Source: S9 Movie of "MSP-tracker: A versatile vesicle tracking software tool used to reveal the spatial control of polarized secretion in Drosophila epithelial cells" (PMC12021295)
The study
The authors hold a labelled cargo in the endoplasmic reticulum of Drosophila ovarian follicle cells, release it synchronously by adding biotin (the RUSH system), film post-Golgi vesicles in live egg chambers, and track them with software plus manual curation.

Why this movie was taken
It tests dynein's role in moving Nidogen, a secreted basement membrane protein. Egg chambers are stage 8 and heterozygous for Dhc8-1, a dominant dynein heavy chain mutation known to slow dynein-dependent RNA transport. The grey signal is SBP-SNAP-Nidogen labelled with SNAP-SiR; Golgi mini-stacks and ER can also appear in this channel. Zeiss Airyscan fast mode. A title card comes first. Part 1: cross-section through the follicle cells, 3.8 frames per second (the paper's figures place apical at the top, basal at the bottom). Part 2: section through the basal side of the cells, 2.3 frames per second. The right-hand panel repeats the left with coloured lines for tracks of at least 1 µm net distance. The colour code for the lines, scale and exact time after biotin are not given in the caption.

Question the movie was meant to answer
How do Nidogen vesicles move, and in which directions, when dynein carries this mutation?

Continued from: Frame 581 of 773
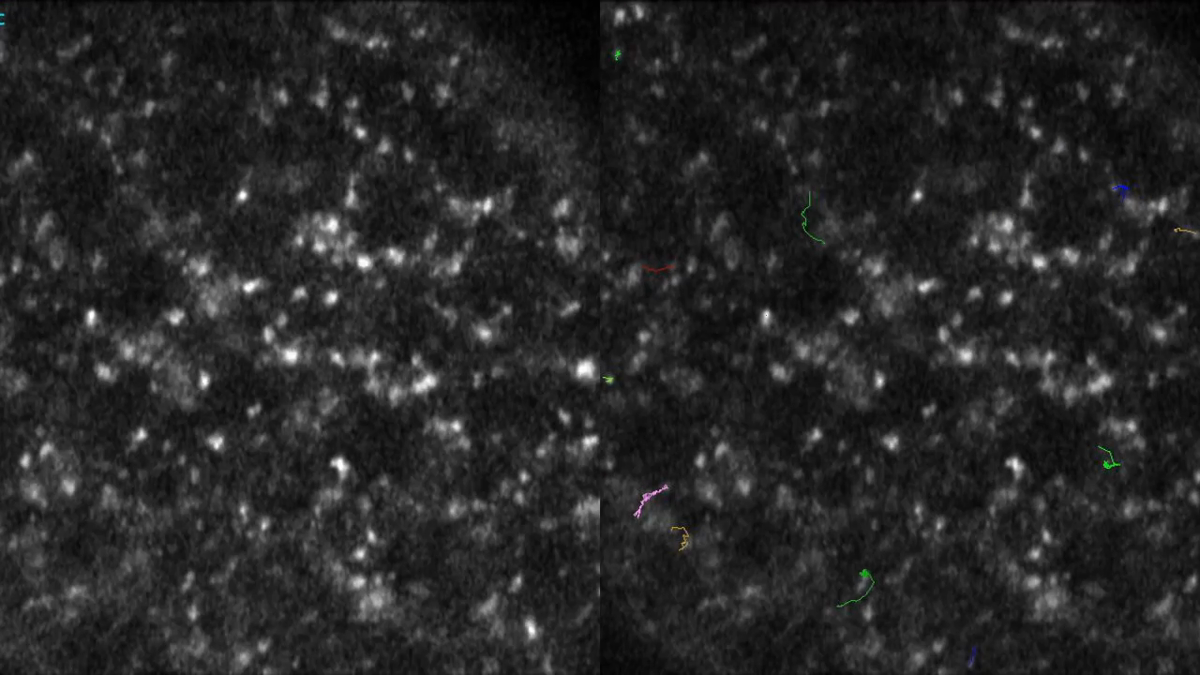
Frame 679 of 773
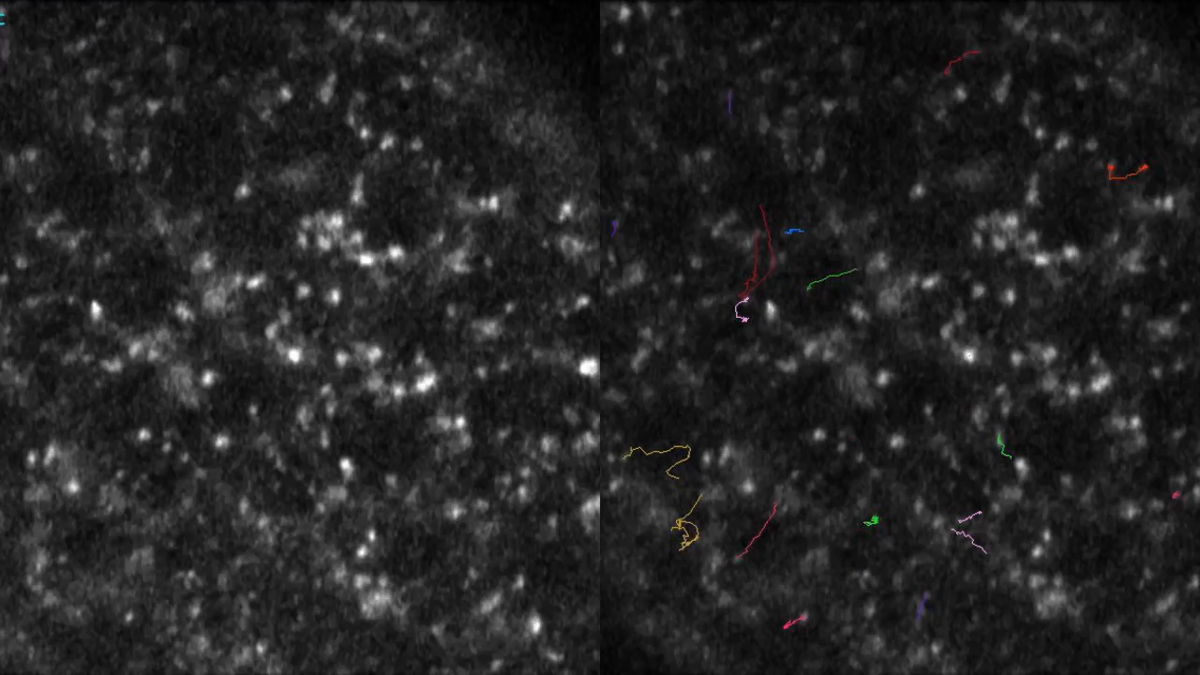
Nidogen carriers at the cell bases now retrace their routes, so the layer supports traffic both ways over almost the same ground. One carrier makes a long, curved run, tangles at the far end, then returns nearly parallel to its outward path. It could have swapped between dynein and kinesin on one microtubule, or kept one motor and moved to a neighbouring microtubule of opposite polarity. A second carrier, first paused near that turning point, hooks only a short way, so the spot may be a crossing or tether.

Pausing is reversible: another carrier that had been nearly still runs and then lingers at its new position, as expected if motor engagement is intermittent. A third hooks back and then makes a long run, while a fourth travels briskly and almost straight. Dhc8-1/+ therefore leaves long basal runs possible, but not necessarily at normal speed or frequency. The large Golgi-like clusters still hold their places.

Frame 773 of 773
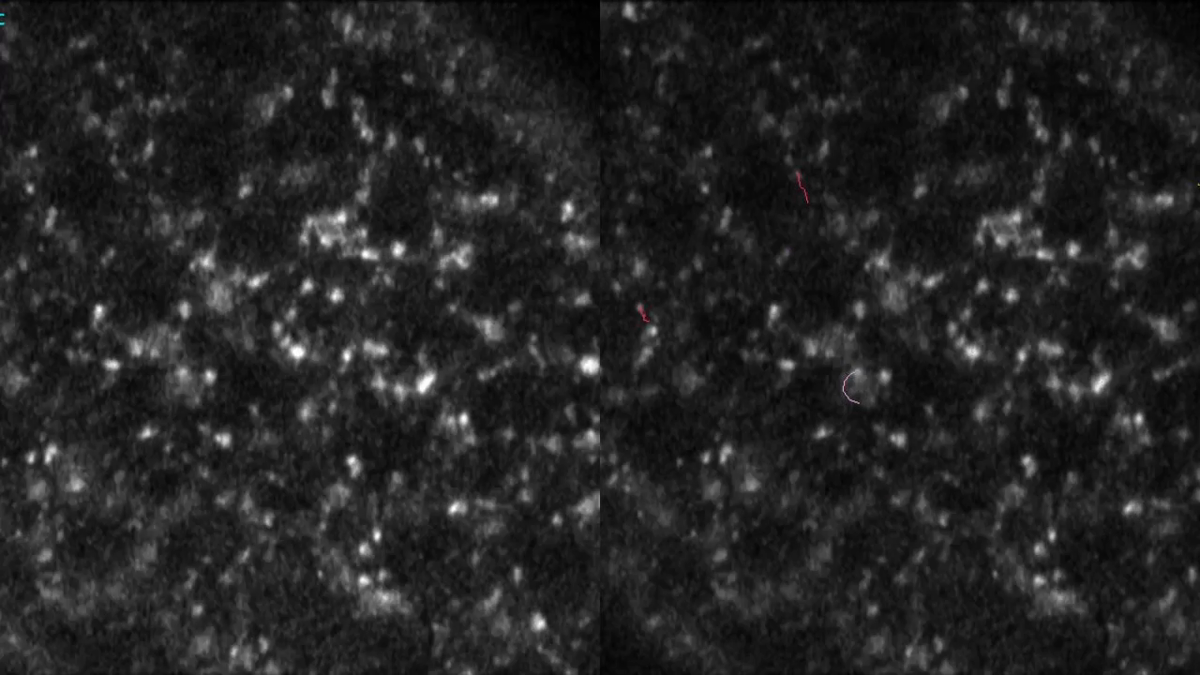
Nidogen carriers keep running beneath the basal surface to the end of the recording, and their turns repeat the pattern seen earlier. Next to the retraced route, one carrier makes a straight run, roughly parallel to it, then bends sharply, while another elsewhere runs straight and then veers off at a steep angle. Such bends suggest switching between crossing microtubules. In contrast, a third advances only by jittering, covering a short path over most of the interval, as expected of brief motor engagement, opposing motors or a tether.

The hazy patch with the bright edge punctum, where two carriers set out earlier, is active again. One carrier starts on it and works its way around its edge in jitters and short runs; soon after that track ends, another begins close to where it stopped and curves back around the same edge in the opposite direction. An early carrier also rounded this edge, so a microtubule, or a bundle, probably bends around the patch and carries traffic both ways.

Few tracks remain at the close, but puncta are still abundant and large clusters stay put, so this probably reflects recordings cut short rather than transport stopping. Dhc8-1/+ cells therefore retain two-way apical-basal traffic and long basal runs; whether mutant dynein slows them, or changes their directional balance, needs matched wild-type tracks.

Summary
Follicle cells make Nidogen in the ER, pass it through Golgi mini-stacks and send it out in carriers that motors probably pull along microtubules. In cross-section (clock 0 to 76 s), carriers moved both ways along the apical-basal axis. Most such runs went basally: one left from beside a bright apical spot between 8 and 13 s, one reached the basal margin at 18 to 19 s, and one paused under the apical surface until 66 s, then crossed nearly half the layer by 69 s. Fewer went apically, including one that crossed over half the layer between 59 and 65 s. Others ran along the apical surface, as one did at about 14 to 16 s before hovering through 32 s. Diffuse, probably ER-held, Nidogen remained.

At the cell bases (frames 385 to 773, clock unreadable), carriers left from beside a hazy patch with a bright punctum, turned sharply, doubled back, retraced routes or jittered in place, while larger clusters stayed put. This mixture fits intermittent motor engagement on crossing or mixed-polarity microtubules. Neither budding nor fusion with the plasma membrane was resolved, so secretion itself was not seen.

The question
The movie answers partly. With one Dhc8-1 copy, Nidogen carriers still move basally and apically (frames 195, 293 and 329) and along the apical surface. Of 19 clearly axial tracks counted here, 15 ended more basal and 4 more apical. The same count in the paper's wild-type cross-section of the same stage and nearly the same length (S6 Movie) gave 19 basal and 9 apical, a split that cannot be told apart from the mutant's with so few tracks. The mutant shows fewer tracks overall, about 28 against 44 of comparable length, although its field holds a longer stretch of epithelium. That agrees with weaker sustained transport. It rests on one field per genotype, on the authors' curation, and on signal and time after biotin that may differ, so it is suggestive only.

At the cell bases carriers run in several directions, with bends, pauses and reversals (frames 483, 581, 679 and 773). Dynein-dependent apical transport is therefore probably not abolished, as expected with a normal heavy chain copy remaining. Whether dynein is slower is not shown: no scale is given, and the cross-section's clock implies about three displayed images per second rather than 3.8, so speeds need calibration. The 1 µm cutoff may exclude early stalls, and direction alone does not identify the motor.

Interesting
First, one hazy patch with a bright edge punctum was a repeated hub. Two carriers set out from beside the punctum on nearly the same first stretch and then turned opposite ways (frames 483 and 581), and three others travelled around the patch's edge, the last retracing its predecessor in reverse (before frame 483, and before frame 773). Persistent microtubules may serve an exit site there. Confidence is moderate for the shared routes, low for budding. Imaging Nidogen with Golgi, Rab10 and microtubule markers would test this.

Second, one carrier returned nearly parallel to its outward route and others bent sharply (frames 679 and 773). Carriers may switch motors on one microtubule or change microtubules at crossings. The paths are clear, but the cause is uncertain. Growing plus ends marked with EB1 would give polarity, and reducing kinesin would show which leg depends on it.

Third, carriers of this basally secreted protein ran along the apical surface, and some lingered beside brighter spots (frames 195 to 329); one came up against such a spot, waited and left again by about 13 s. They might be exchanging cargo, tethered, or awaiting return to the basal side. Confidence is high for the movement, low for its purpose. Longer tracking with Golgi and endosome markers, plus a cell-impermeant SNAP dye to detect apical release, would separate these.

